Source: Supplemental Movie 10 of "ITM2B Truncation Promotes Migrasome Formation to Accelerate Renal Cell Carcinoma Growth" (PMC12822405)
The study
The authors work with cultured renal carcinoma cells and mouse tumours. They study a shortened form of ITM2B (residues 1-115) and migrasomes, the vesicular organelles that form on retraction fibers, thin membrane strands left behind migrating cells. They also ask how proteins get into migrasomes.

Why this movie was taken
It belongs to the part on caspase-7. Human 786-O cells express GFP-ITM2B 1-115 (green) and caspase-7 carrying BFP at one end and mCherry at the other (BFP-CASP7-mCherry). Activation removes the BFP end, so mCherry (red) without BFP reports active caspase-7, and both together report the full-length form. No blue is evident in the two frames seen. It is a live time-lapse in a single panel; overlapping green and red look yellow to orange. The printed clock runs from 00:00 to 02:54, units not given. No scale bar is visible. The movie was matched by its number and colours, as the file has no descriptive caption.

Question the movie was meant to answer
Where are the ITM2B fragment and the caspase-7 signal relative to each other and to the fibers, and does either change over time?

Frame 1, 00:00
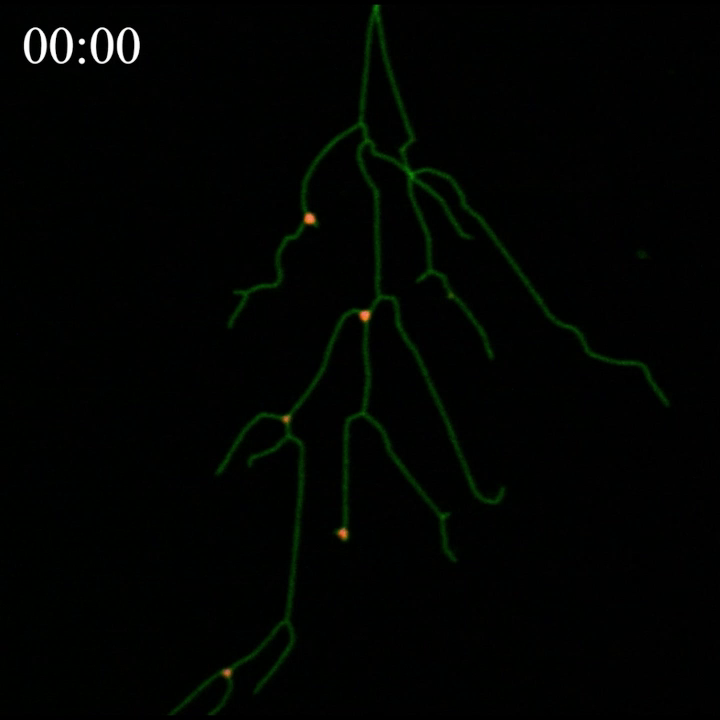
A migrating 786-O carcinoma cell has left behind a branched set of retraction fibers, thin membrane tubes drawn out of its trailing edge where adhesions held on. The cell body is not visible; it probably lies beyond the point where the fibers converge. In other work, migrasomes swell from such fibers where tetraspanins and cholesterol gather and integrins anchor the membrane, and they can carry cytosolic cargo out of the cell.

The ITM2B fragment, a membrane protein, already lines the whole network as fairly even GFP signal. Caspase-7, a soluble executioner protease normally activated by cleavage, appears instead as mCherry in five separate bodies on fibers, at branch points or at a tip. These are probably migrasomes of differing size, and GFP overlaps mCherry in them. A sixth, fainter swelling carries GFP with little mCherry, so loading may vary.

Caspase-7 could be selectively recruited, perhaps through ITM2B, but a wider vesicle also holds more cytosol than a thin fiber, so volume alone could contribute. BFP accompanies mCherry in all five bodies, far above its level on the fibers, so full-length caspase-7 is probably present from the start; some cleaved enzyme may be mixed in. The movie will test whether caspase-7 stays confined there, moves along fibers or accumulates, and whether it keeps its BFP end.

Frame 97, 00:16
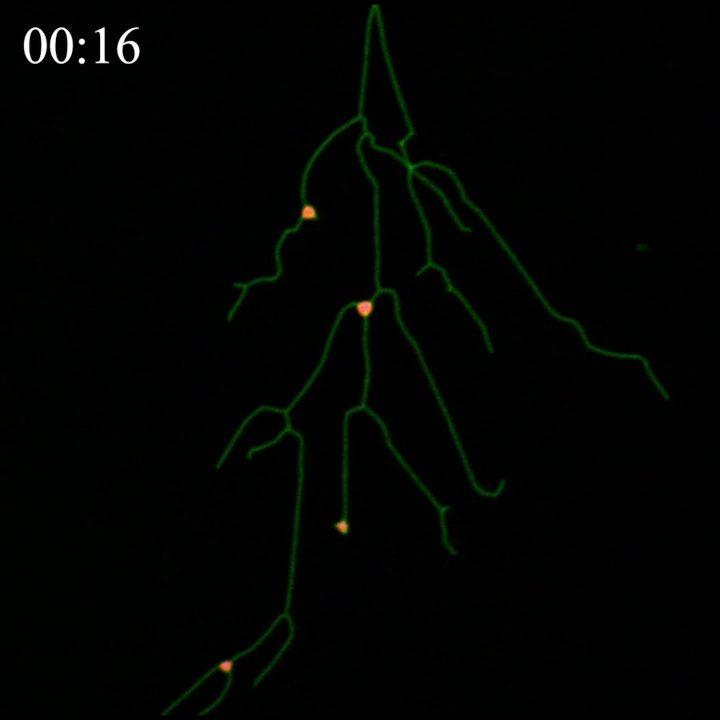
The migrasomes are diverging: larger ones gain membrane and caspase-7 while small ones disappear. The same image is repeated until 00:10, so that stretch says nothing about stability. By 00:16 the central body has widened by about 40% in diameter, the one on the curved fiber by roughly 15%, and the one at the distal fork has also grown and brightened in mCherry. Meanwhile the small branch-point body downstream of the central one loses its mCherry and most of its GFP focus by about 00:15, yet its fiber stays intact, and the faint sixth swelling flattens too.

One guess is that the small body drained through the fiber into its larger neighbour, since narrower vesicles tend to have higher internal pressure. Swellings that form and then shrink back beside stable, growing ones are also known from other cells, where those with less tetraspanin 4 fail (PMC9950420). No mCherry is seen travelling between bodies, and detachment or a focus shift remains possible. Growth at several sites probably also needs supply from elsewhere on the network.

GFP-ITM2B now edges the largest bodies around an mCherry-rich core, as expected for membrane enclosing soluble cargo. BFP strengthens in the central body as it fills, so much of the incoming caspase-7 is probably full-length.

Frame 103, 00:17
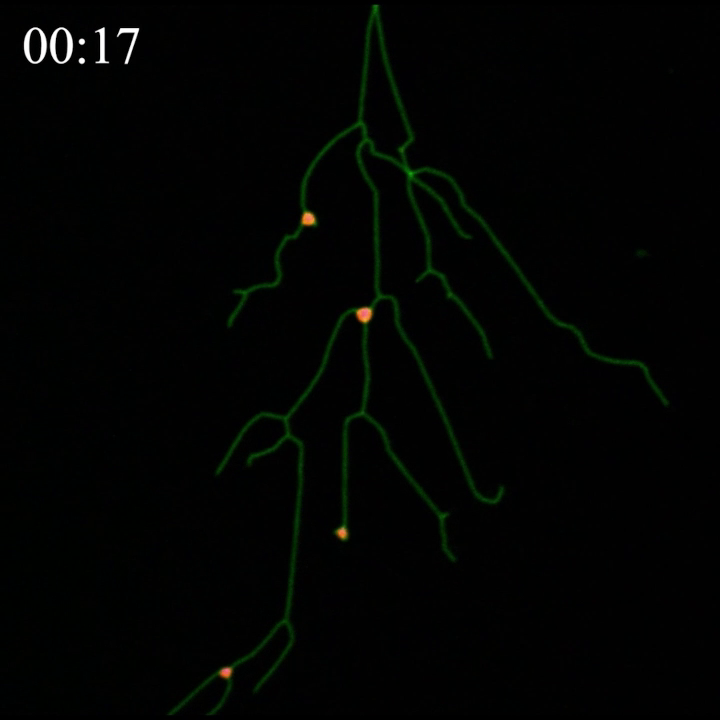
The migrasomes and their fibers hold steady over this single clock step. The whole network, along with an isolated GFP speck off to its side, shifts together by the same small amount. That is drift of the field, not fibers retracting or migrasomes travelling. Each caspase-7-loaded migrasome keeps its place on its own fiber, and any difference in size or mCherry is no larger than frame-to-frame flicker.

The branch point downstream of the central migrasome still has no mCherry or GFP focus, so its loss was not a one-frame dropout, though one step is too short to exclude a lasting focus change. No mCherry is visible along the thin fibers between migrasomes, while GFP-ITM2B continues to line them. Caspase-7 therefore remains concentrated in the swellings, either because something there holds it or because the fiber lumen contains too little to detect. This interval cannot separate the two.

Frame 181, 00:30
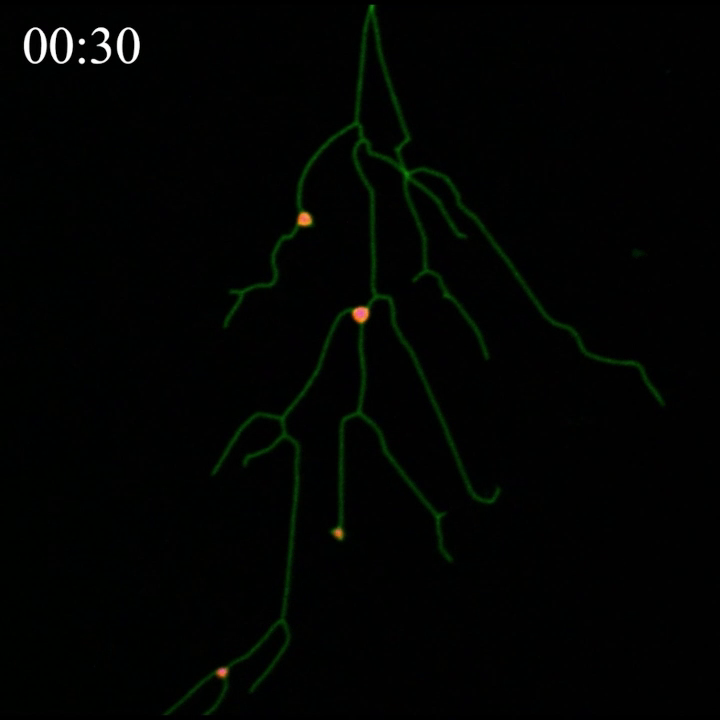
The central migrasome keeps filling, slowly and in place, while the one at the fiber tip loses cargo signal. The central body becomes rounder, about 9% wider and brighter in its core, as expected when added lumenal volume puts its GFP-ITM2B membrane under more even tension. The migrasome on the curved fiber enlarges by about 5%, and the tip migrasome dims in mCherry while keeping some GFP. The fibers neither retract nor re-branch, so the surviving migrasomes stay anchored.

The opposite trends argue against uniform bleaching or a field-wide focus change. Cargo may be redistributing through fiber lumens toward larger bodies, but no mCherry is visible in transit, and local leakage or tilt could also dim the tip.

BFP in the central core rises by about 40% but stays level in the curved-fiber body. BFP-bearing full-length caspase-7 is therefore probably accumulating in the central one. A retained BFP fragment could contribute, and because mCherry is already at the top of the display range, the cleaved share cannot be read from their ratio.

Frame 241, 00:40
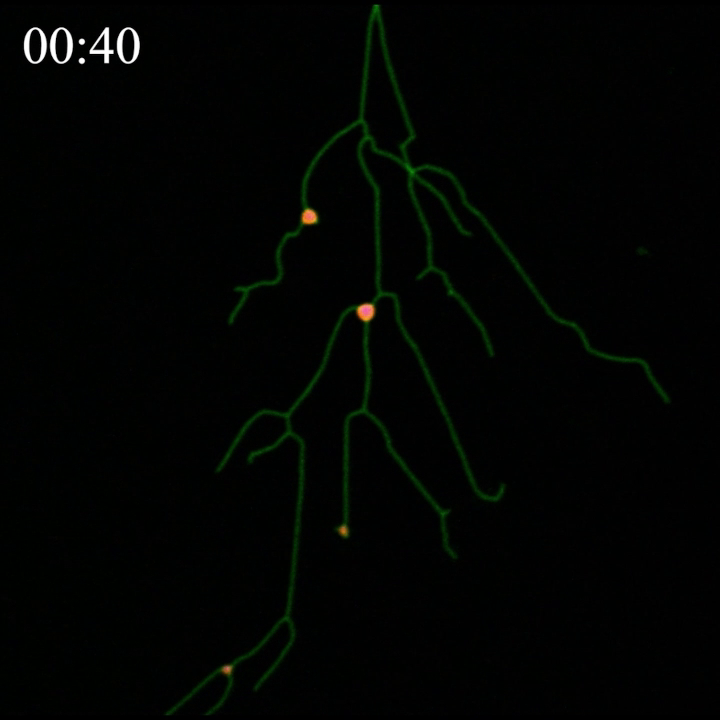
The migrasome population is sorting further by size: the two largest keep gaining volume, while both small distal ones lose cargo. The migrasome on the curved fiber and the central one each widen by about 6-7% in place. The distal-fork migrasome, which had brightened by 00:16, now shrinks and dims in mCherry, mostly by about 00:36, and the tip migrasome continues to fade.

Loss from both small bodies fits the idea that narrower vesicles, under higher curvature-driven pressure, drain through the fiber lumen into wider ones. GFP-ITM2B fibers beside the shrinking bodies stay equally sharp, making a distal focus tilt less likely. Still, no mCherry is seen in transit; local leakage would look similar, as would independent failure of swellings that lack a stabilizing tetraspanin domain.

ITM2B lines every fiber, so its presence alone does not determine which sites retain caspase-7. The central core keeps a strong BFP signal beside its mCherry, so full-length caspase-7 probably remains there, in an unknown proportion.

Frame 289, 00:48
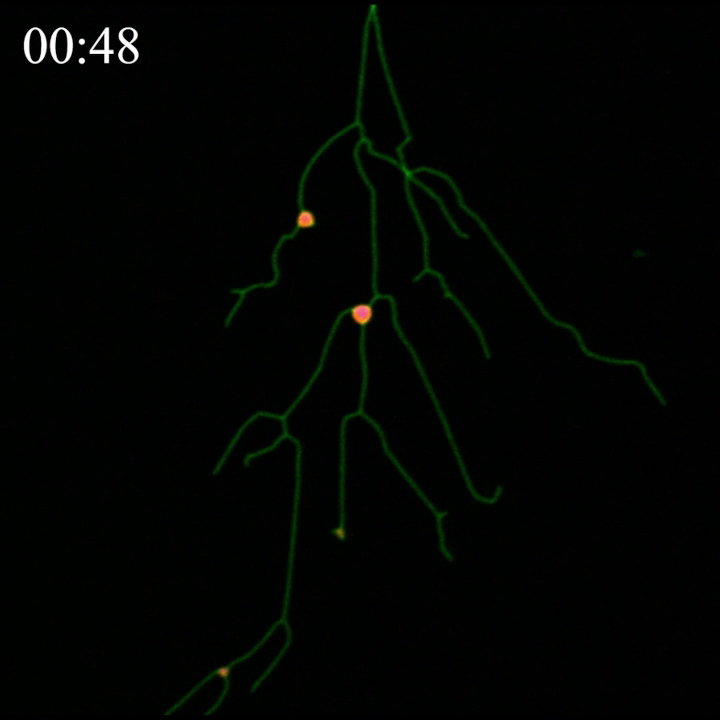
The central migrasome is still inflating, while the tip migrasome is becoming a membrane remnant with little caspase-7. The central body widens by about 9% and its mCherry-rich core fills more of it; the one on the curved fiber also grows, by about 4%, so growth is still shared though unequal. The distal-fork migrasome stays small with no loss beyond flicker; its decline has slowed.

At the tip, mCherry fades further through the interval, but a GFP-ITM2B focus remains. Soluble cargo and membrane protein are therefore lost separately here, unlike at the small branch-point body, where both foci vanished. Deflation into the fiber could leave crumpled membrane behind, but so could leakage through a damaged membrane, known for mature migrasomes in other work (PMC9786993). This makes drainage less secure as a single explanation for all the shrinking bodies.

The focus also shows that locally concentrated ITM2B fragment is not sufficient to hold caspase-7; retention probably also needs an intact, swollen lumen.

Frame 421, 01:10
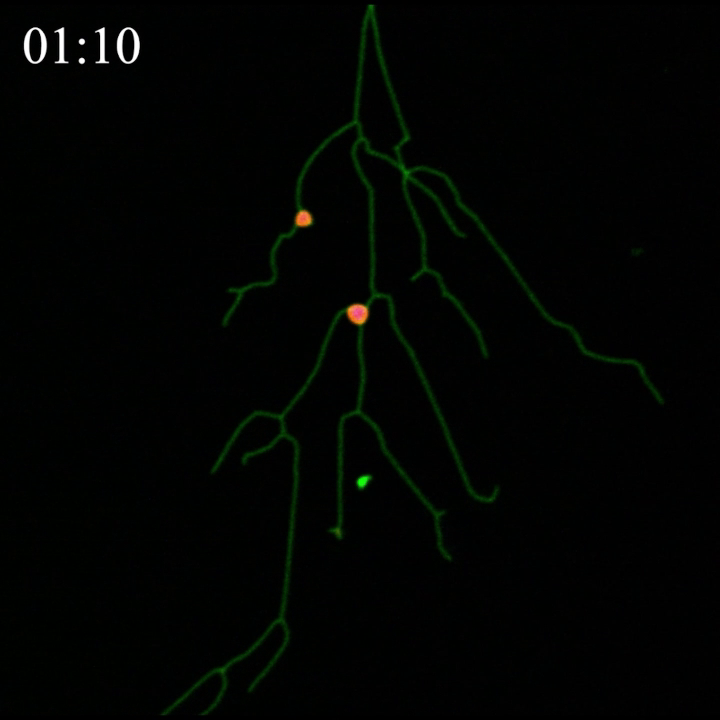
Nearly all detectable caspase-7 now sits in two migrasomes, because the distal-fork body has completely deflated. Its mCherry faded mostly between about 00:51 and 00:59, and its GFP-ITM2B focus went with it, while the fork's fibers stayed intact. Its membrane therefore probably flattened back into the fiber, like that of the small branch-point body. At the tip, only a trace of mCherry remains, but it is still above fiber level, and a weak GFP remnant persists.

The central migrasome widens by a further 7% or so while the one on the curved fiber keeps its size. Drainage toward the larger body would fit, but no cargo is seen traveling the long path between them, and the central body makes no matching jump in size. BFP in the curved-fiber body declines slightly, while in the central one it holds.

By 01:10 a bright GFP particle without visible mCherry sits between fibers, attached to none. Its abrupt arrival suggests a free vesicle or membrane fragment drifting into focus, not a migrasome growing there.

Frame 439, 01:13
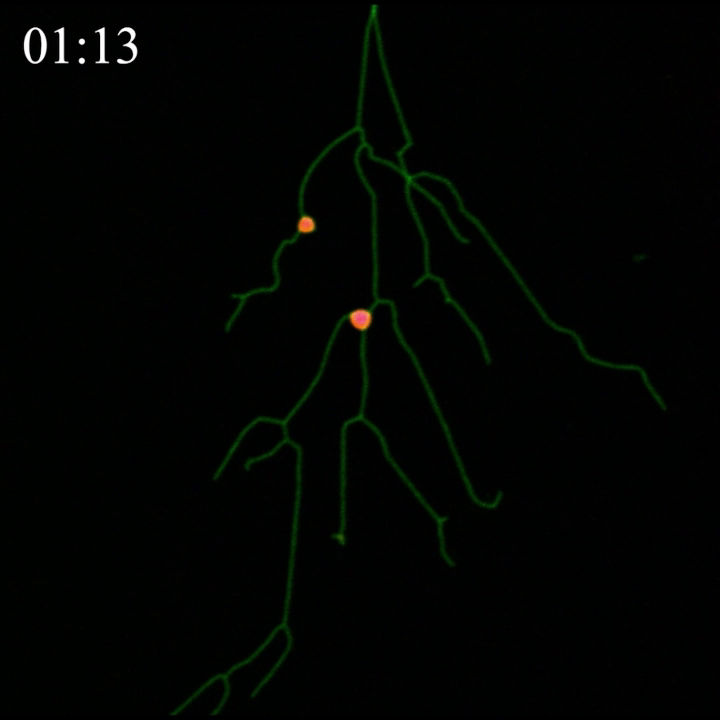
The free GFP particle leaves as abruptly as it came: it is still present early at 01:10 and gone by 01:11, while the fibers on either side stay continuous and gain no new swelling. This supports the earlier reading of a passing object, since a migrasome anchored to a fiber would be expected to stay put. It may have been a shed vesicle or membrane fragment carrying the ITM2B fragment, although fluorescent debris is possible. Because it showed no visible mCherry, it offers no evidence of caspase-7 being exported.

The attached system is otherwise steady. Both remaining migrasomes hold their size and mCherry signal to within flicker, and the GFP remnant persists at the tip. Fibers, migrasomes and the isolated off-side speck all shift together, so this is field drift and not migration. With the small bodies deflated, the central migrasome shows no measurable growth here. That would fit a dwindling supply, but this interval is too short to tell a plateau from slow filling.

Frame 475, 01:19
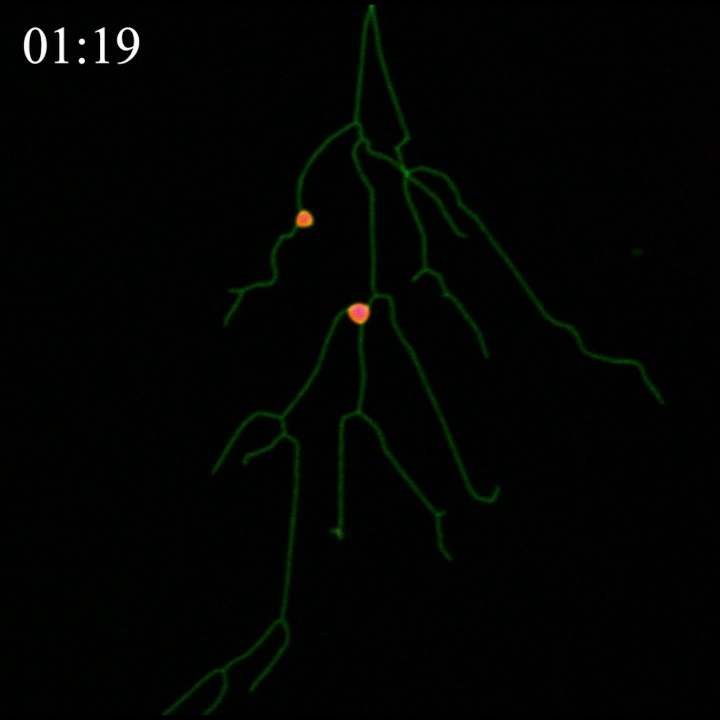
The two surviving migrasomes keep their mCherry-caspase-7 and their places on their fibers, and both are probably swelling very slowly. Each is wider by only about 1-2% since 01:13, at the edge of flicker, but the direction is the same in both. The fibers neither retract nor regain swellings, and the whole network and the off-side speck drift together. The GFP-ITM2B remnant at the tip persists with a trace of mCherry.

This bears on the drainage idea. The migrasome on the curved fiber is smaller than the central one, so a simple pressure difference through an open lumen should slowly empty it, yet it shrinks not at all. The connecting path may be too long or narrow for flow to show over this interval, or a constricted neck or stiff membrane may hold the cargo in. In other work, tetraspanin-enriched domains stiffen migrasome membrane (PMC9786993).

The central core holds about twice the BFP signal of the curved-fiber one, so their content of full-length caspase-7 probably differs; neither shows a lasting change in it here.

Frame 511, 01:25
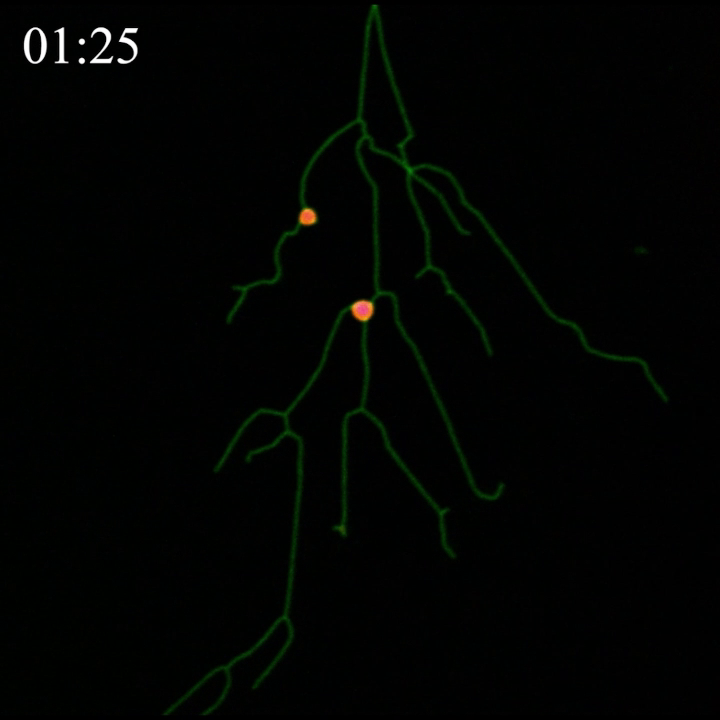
The two remaining migrasomes keep their caspase-7 and their anchorage and go on swelling almost imperceptibly. Neither gains more than 1-2% in width since 01:19, but set against 01:10 both are wider by about 3-5%, so this is slow growth and not a standstill. The curved-fiber body still does not empty toward the larger central one, and the longer this lasts, the less likely it seems that the two exchange contents freely, though slow flow below detection remains possible. GFP-ITM2B still lines the unretracted fibers and marks the tip remnant, so the membrane scaffold persists where little caspase-7 is left. The network and the off-side speck again drift together.

At 01:22 a tiny mCherry speck without GFP appears beside the fiber below the central migrasome, and it is gone by 01:23. It lies off the fiber, and the migrasome loses no measurable signal, so it is not evidence of cargo moving through the lumen or escaping. Detector noise or passing debris is the likelier explanation.

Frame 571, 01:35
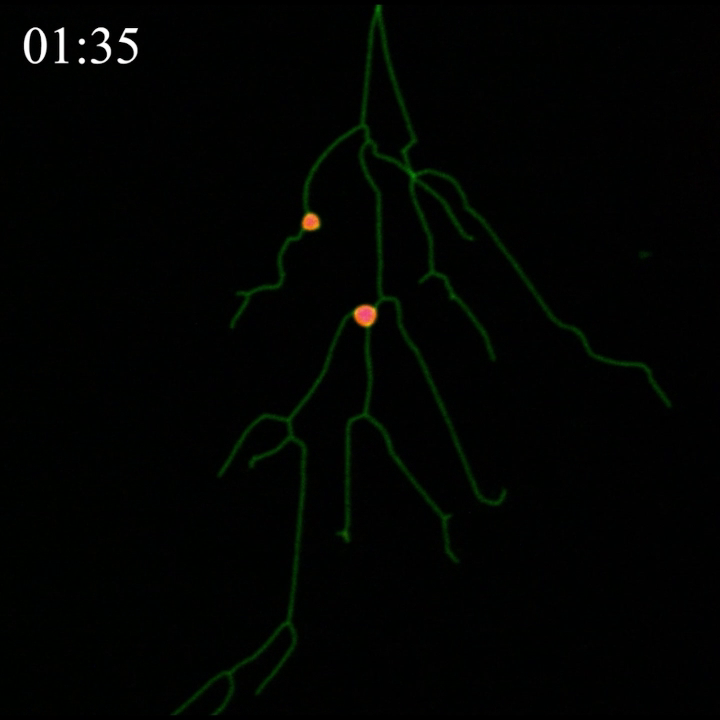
Both surviving migrasomes keep filling slowly, and the pace now shows within a single interval. The central one becomes about 4% wider, and its mCherry-rich core occupies a little more of it. The one on the curved fiber widens by about 3% over the same time, so it is not the donor.

Drainage from neighboring swellings cannot readily explain growth in both, because the small bodies had already lost nearly all their visible cargo. Fluid and dilute cargo could instead come from the thin fibers or the unseen cell body; in other work migrasomes grow while receiving cytosol from the cell body (PMC9786993). Osmotic swelling is another possibility. Water alone should dilute mCherry, but the cores sit at the top of the display range, so their steady brightness does not test this.

The GFP-ITM2B remnant at the tip persists, and the unretracted fibers keep their lining and show no mCherry in transit. BFP holds nearly level in both bodies, so there is still no sign of caspase-7 losing its BFP end in this interval.

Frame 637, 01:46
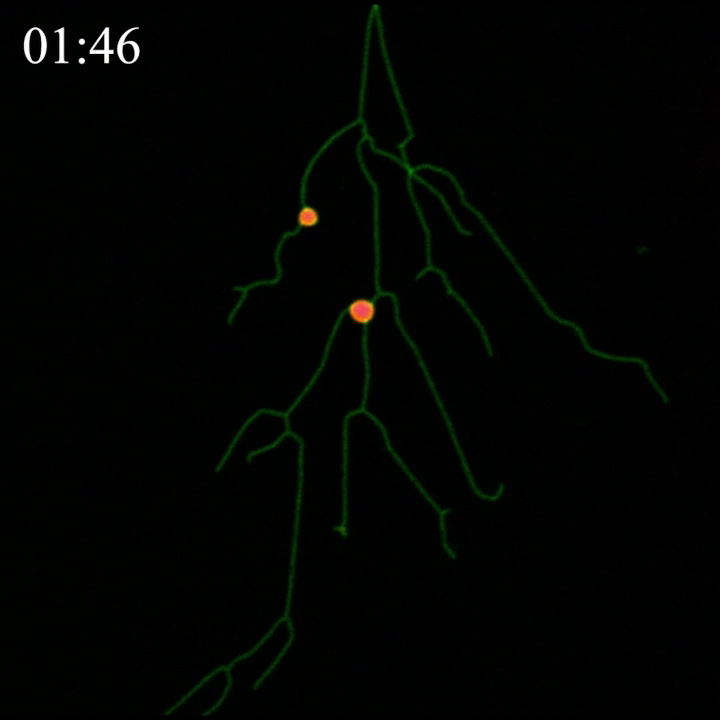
Both migrasomes are filling faster, and caspase-7 in both is losing BFP signal. The central one widens by about 6% and the curved-fiber one by about 4% since 01:35, so growth remains shared and neither body donates to the other.

BFP in the central core drops by about a quarter, mostly after about 01:36, and falls by about a fifth in the curved-fiber body over the same time. Less BFP beside mCherry is what cleavage of full-length caspase-7 would give, but only if the freed BFP fragment is degraded or escapes; a fragment trapped in the lumen would keep glowing. Swelling by itself would dilute BFP by roughly 10-20%, accounting for part or most of the fall, and mCherry at the top of the display range cannot show whether it is diluted too. BFP bleaching, or newly arriving protein that is already cleaved, remain alternatives. Activation is therefore possible, not shown.

The GFP-ITM2B fibers stay anchored and the tip remnant persists.

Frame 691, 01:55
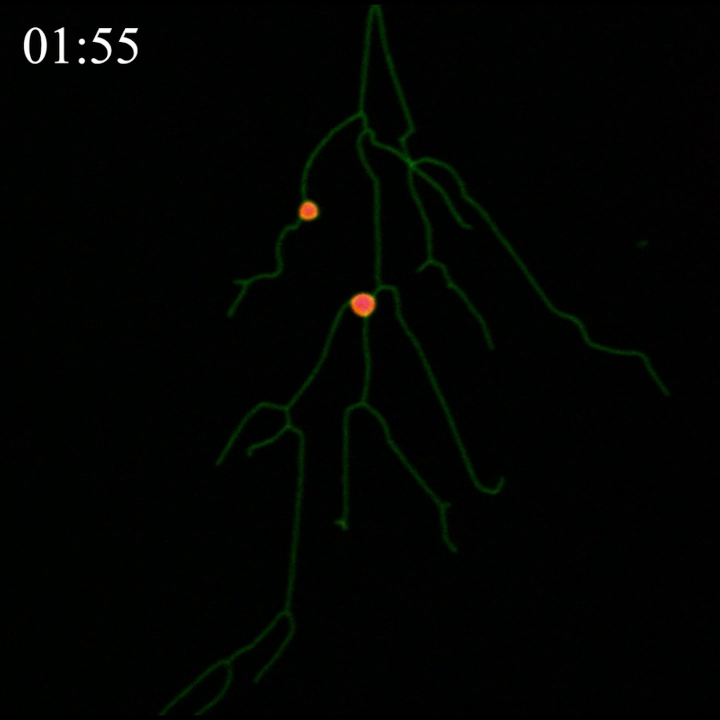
The two migrasomes pass through a slower stretch, each keeping its caspase-7 and its place on its fiber. Both end only about 1-2% wider, within flicker here, and neither shrinks, so there is no sign of exchange between them.

GFP-ITM2B dims across all fibers and the off-side speck at about 01:50, recovers by 01:52, and is lower again at 01:55. BFP in both bodies dips with it at 01:50. Such a reversible, field-wide change is probably a detection or focus fluctuation, not loss of the fragment from membrane. The tip remnant dims with it, so this is not evidence of further decay. mCherry barely responds, probably because the cores are at the top of the display range, and so its steadiness does not show that the caspase-7 concentration is constant.

Outside the dips, BFP in both cores stays near its 01:46 level: it neither falls further nor returns to what it was at 01:35. The loss by 01:46 therefore looks lasting, while its cause, whether cleavage, dilution or bleaching, stays open.

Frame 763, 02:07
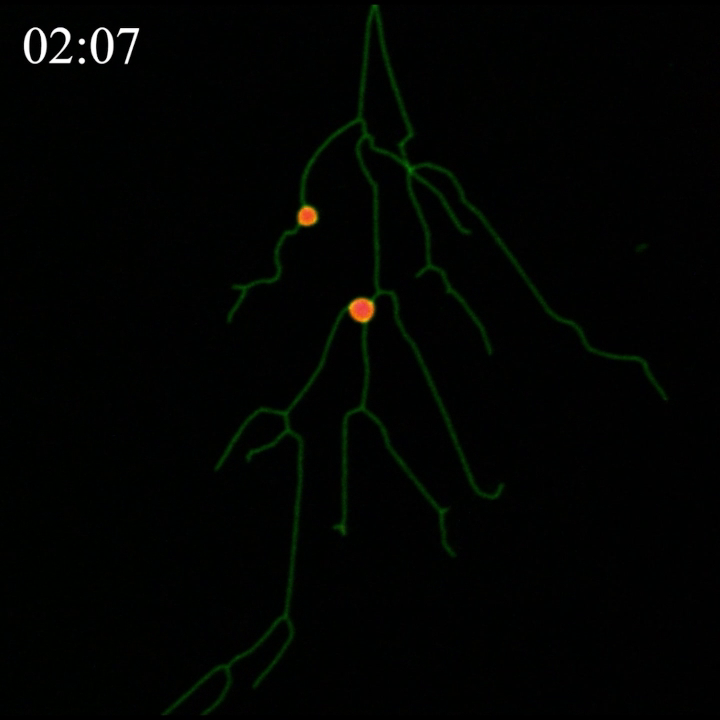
The two surviving migrasomes resume clear growth together, each about 4-5% wider than at 01:55, and BFP falls further in both. GFP-ITM2B signal also recovers from its dip over the fibers and around both bodies, but the widening builds up steadily and continues after that recovery, so a brighter rim does not explain it. Both filling together argues against one draining into the other and favors a shared supply or osmotic swelling.

The deflated sites regain no mCherry, and none appears in the thin fibers, so caspase-7 that was lost is not visibly reloaded. The fibers neither retract nor branch, and they drift together with the migrasomes and the off-side speck, which means anchorage is intact.

BFP dips sharply at 01:57 and partly returns by 01:59, in step with the field-wide fluctuation in GFP, so that dip is not caspase-7 processing. Beneath it lies a net loss of about a quarter in each core. That exceeds the 12-15% dilution expected from the added volume, so cleavage with loss of the BFP fragment, or bleaching, probably contributes.

